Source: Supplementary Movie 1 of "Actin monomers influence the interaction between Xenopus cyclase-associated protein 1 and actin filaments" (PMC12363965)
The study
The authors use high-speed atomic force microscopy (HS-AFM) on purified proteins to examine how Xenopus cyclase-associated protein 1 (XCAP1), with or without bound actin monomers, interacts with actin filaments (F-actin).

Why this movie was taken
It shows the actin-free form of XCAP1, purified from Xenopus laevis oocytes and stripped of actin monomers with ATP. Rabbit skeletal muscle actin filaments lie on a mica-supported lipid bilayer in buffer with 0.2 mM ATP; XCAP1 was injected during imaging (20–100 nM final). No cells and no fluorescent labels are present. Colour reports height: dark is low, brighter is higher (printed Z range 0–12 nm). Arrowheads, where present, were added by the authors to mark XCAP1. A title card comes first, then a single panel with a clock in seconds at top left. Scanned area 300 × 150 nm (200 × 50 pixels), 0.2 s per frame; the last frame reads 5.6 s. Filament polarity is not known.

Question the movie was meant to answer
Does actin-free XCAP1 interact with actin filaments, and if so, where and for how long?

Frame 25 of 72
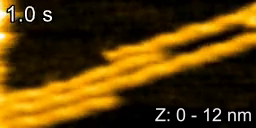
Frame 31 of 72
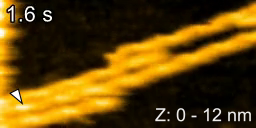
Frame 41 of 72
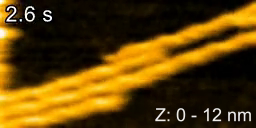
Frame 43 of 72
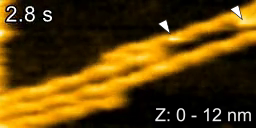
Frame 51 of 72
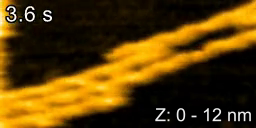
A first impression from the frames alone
Actin-free XCAP1 makes brief contacts with F-actin, some apparently on filament sides, without visible severing. Seen: nine author-marked height gains in seven of 29 scans, most marked in one 0.2 s scan, after which the filament stays continuous. The 1.6 s contact lies away from any visible end. Established: without actin monomers, CAP C-terminal domains can speed barbed-end subunit loss, and N-terminal domains touch filament sides briefly. Inference: XCAP1 without bound actin and without listed cofilin still has weak, fast-releasing side binding. Crossovers can mimic some of these height gains.

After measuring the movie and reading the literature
Actin-free CAP touches actin filaments only briefly
Without bound actin monomers, the frog actin regulator CAP1 appears to touch actin filaments for about one 0.2-second scan, at least once far from any visible end and without a visible cut, as the authors themselves report and measure.

CAP proteins recycle actin and help take filaments apart. This movie asks whether frog CAP1, stripped of its actin monomers, still touches filaments. It appears to, briefly, and the paper already says so.

What cannot be tested comes first. No movie of filaments without XCAP1 is offered and the Methods describe no such analysis, so the rate of false contacts is unknown. Only one actin-free movie exists.

Seen: ten arrowheads in seven of 29 scans, nine contacts if 0.4 and 0.6 s are one, eight of them lasting one scan. With arrowheads masked, eight of ten marks exceed every unmarked peak in height gain over their own site; after correcting scan brightness, six of ten exceed the same cut-off, against one unmarked peak. The best side example, at 1.6 s, is the highest of all 29 scans at its place and is gone one scan later. No gap opens at any mark.

Against: when scaled by each site's variability, unmarked peaks are as common as marked ones (15 against 9 above three SD), and authors naturally mark bright spots, so the separation is partly circular. Five of ten marks sit at two junctions where overlap adds height. The 4.6 s outer-flank contact, offered as support, is only 2.6 SD up in the brightest scan and weakens on correction. The 2.8 s mark is about one scan line high. So this movie gives one clean side contact out of nine.

The second movie, with actin-loaded complex, shows similar brief small particles and one large particle lasting about 2 s. That contrast favours binding over tip noise, but is a single particle.

The paper carries the claim: 126 contacts, 0.20 s dwell, 12.3 nm against 8-9 nm bare, sides and ends, severing very rare. Fig 4 reports occupancy of 10.6% at ends and 3.7% on sides, with side examples on other filaments. Two caveats: 0.20 s equals one scan time, and the 1.8 s "end" contact peaks about 23 nm inside the tip. The actin-free lane in Fig 1 keeps a faint band at actin's size.

Side contacts under 1 s were already described for CAP oligomers, as was barbed-end activity without monomers; a later review restates this AFM result. Mechanism, affinity and the domain responsible are inferred, here and in the paper.

Conclusion: the observation holds, and the fast side-contact reading is supported chiefly by the paper's pooled data. Nothing here is new.

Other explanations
1. Helix crowns, overlap or ends rising where filaments meet. For: 5 of 10 marks at two repeat sites; unmarked peaks there at 1.8-2.0 s reach excess 113-140. Against: 1.6 and 1.8 s marks are away from junctions and top all other scans at their sites. Some marks likely; as full explanation 0.12.
2. Scan or feedback noise, or whole-scan offset. For: 4.6 s scan is ~7% brighter; 2.8 s spot is about one line high. Against: most spots span about two lines; 6 of 10 stay beyond excess 150 after normalisation with 1 unmarked. As full explanation 0.06.
3. The 1.6 s contact is really at a hidden or off-image end. For: crowded bundle, edge ~25 nm away. Against: no end is seen there in 29 scans. For this mark 0.15. It does not affect the paper's Fig 4B side examples.
4. Severing or end loss below resolution. Authors: very rare, not analysed. 5.6 s is too short to exclude it. 0.05 here.
5. Residual actin-loaded XCAP1 made the contacts. For: faint actin band in Fig 1B lane 3. Against: single volume population near 320 nm3, matching the small class. 0.05.

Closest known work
Nearest: PMC12363965 (opened), the source: same result with larger N; nothing is left as new.
PMC10692737 (opened, passages): states that CAP oligomers touch filament sides through HFDs for <1 s, and that monomer-free CAP1 speeds barbed-end loss; TIRF, mouse proteins.
PMC6876572 (opened, passages): Srv2 lacking CARP prefers pointed ends of cofilin-coated filaments, dwell 2.2 s; cites earlier side binding with cofilin. Yeast, fluorescence.
PMC13703239 (opened, passages): later review restating this AFM result with its surface and scanning-force caveats; notes that a TIRF study did not report side binding.
PMC8113726 (opened, passages): HS-AFM of the XCAP1-actin complex; passages read give no filament-binding kinetics.
PMC6876575 (text searched, no match for side-binding terms): pointed-end mechanism; by the source paper's account it found no N-CAP side binding, which is evidence against HFD as the side contact.

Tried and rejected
Global brightness ranking picked up painted arrowheads; replaced by fixed-site traces and a masked peak test. z-score as a detector was rejected as evidence: it flags as many or more unmarked peaks (z>3: 15 vs 9 marks). The marked-vs-unmarked rank test (p~4e-8) is not used as proof, since the authors chose bright spots. 4.6 s outer flank rejected as independent support. Late retreat of the lower tip (~10-19 nm) not read as depolymerisation because the bundle bends. Site traces are affected by filament motion, so SDs are approximate.

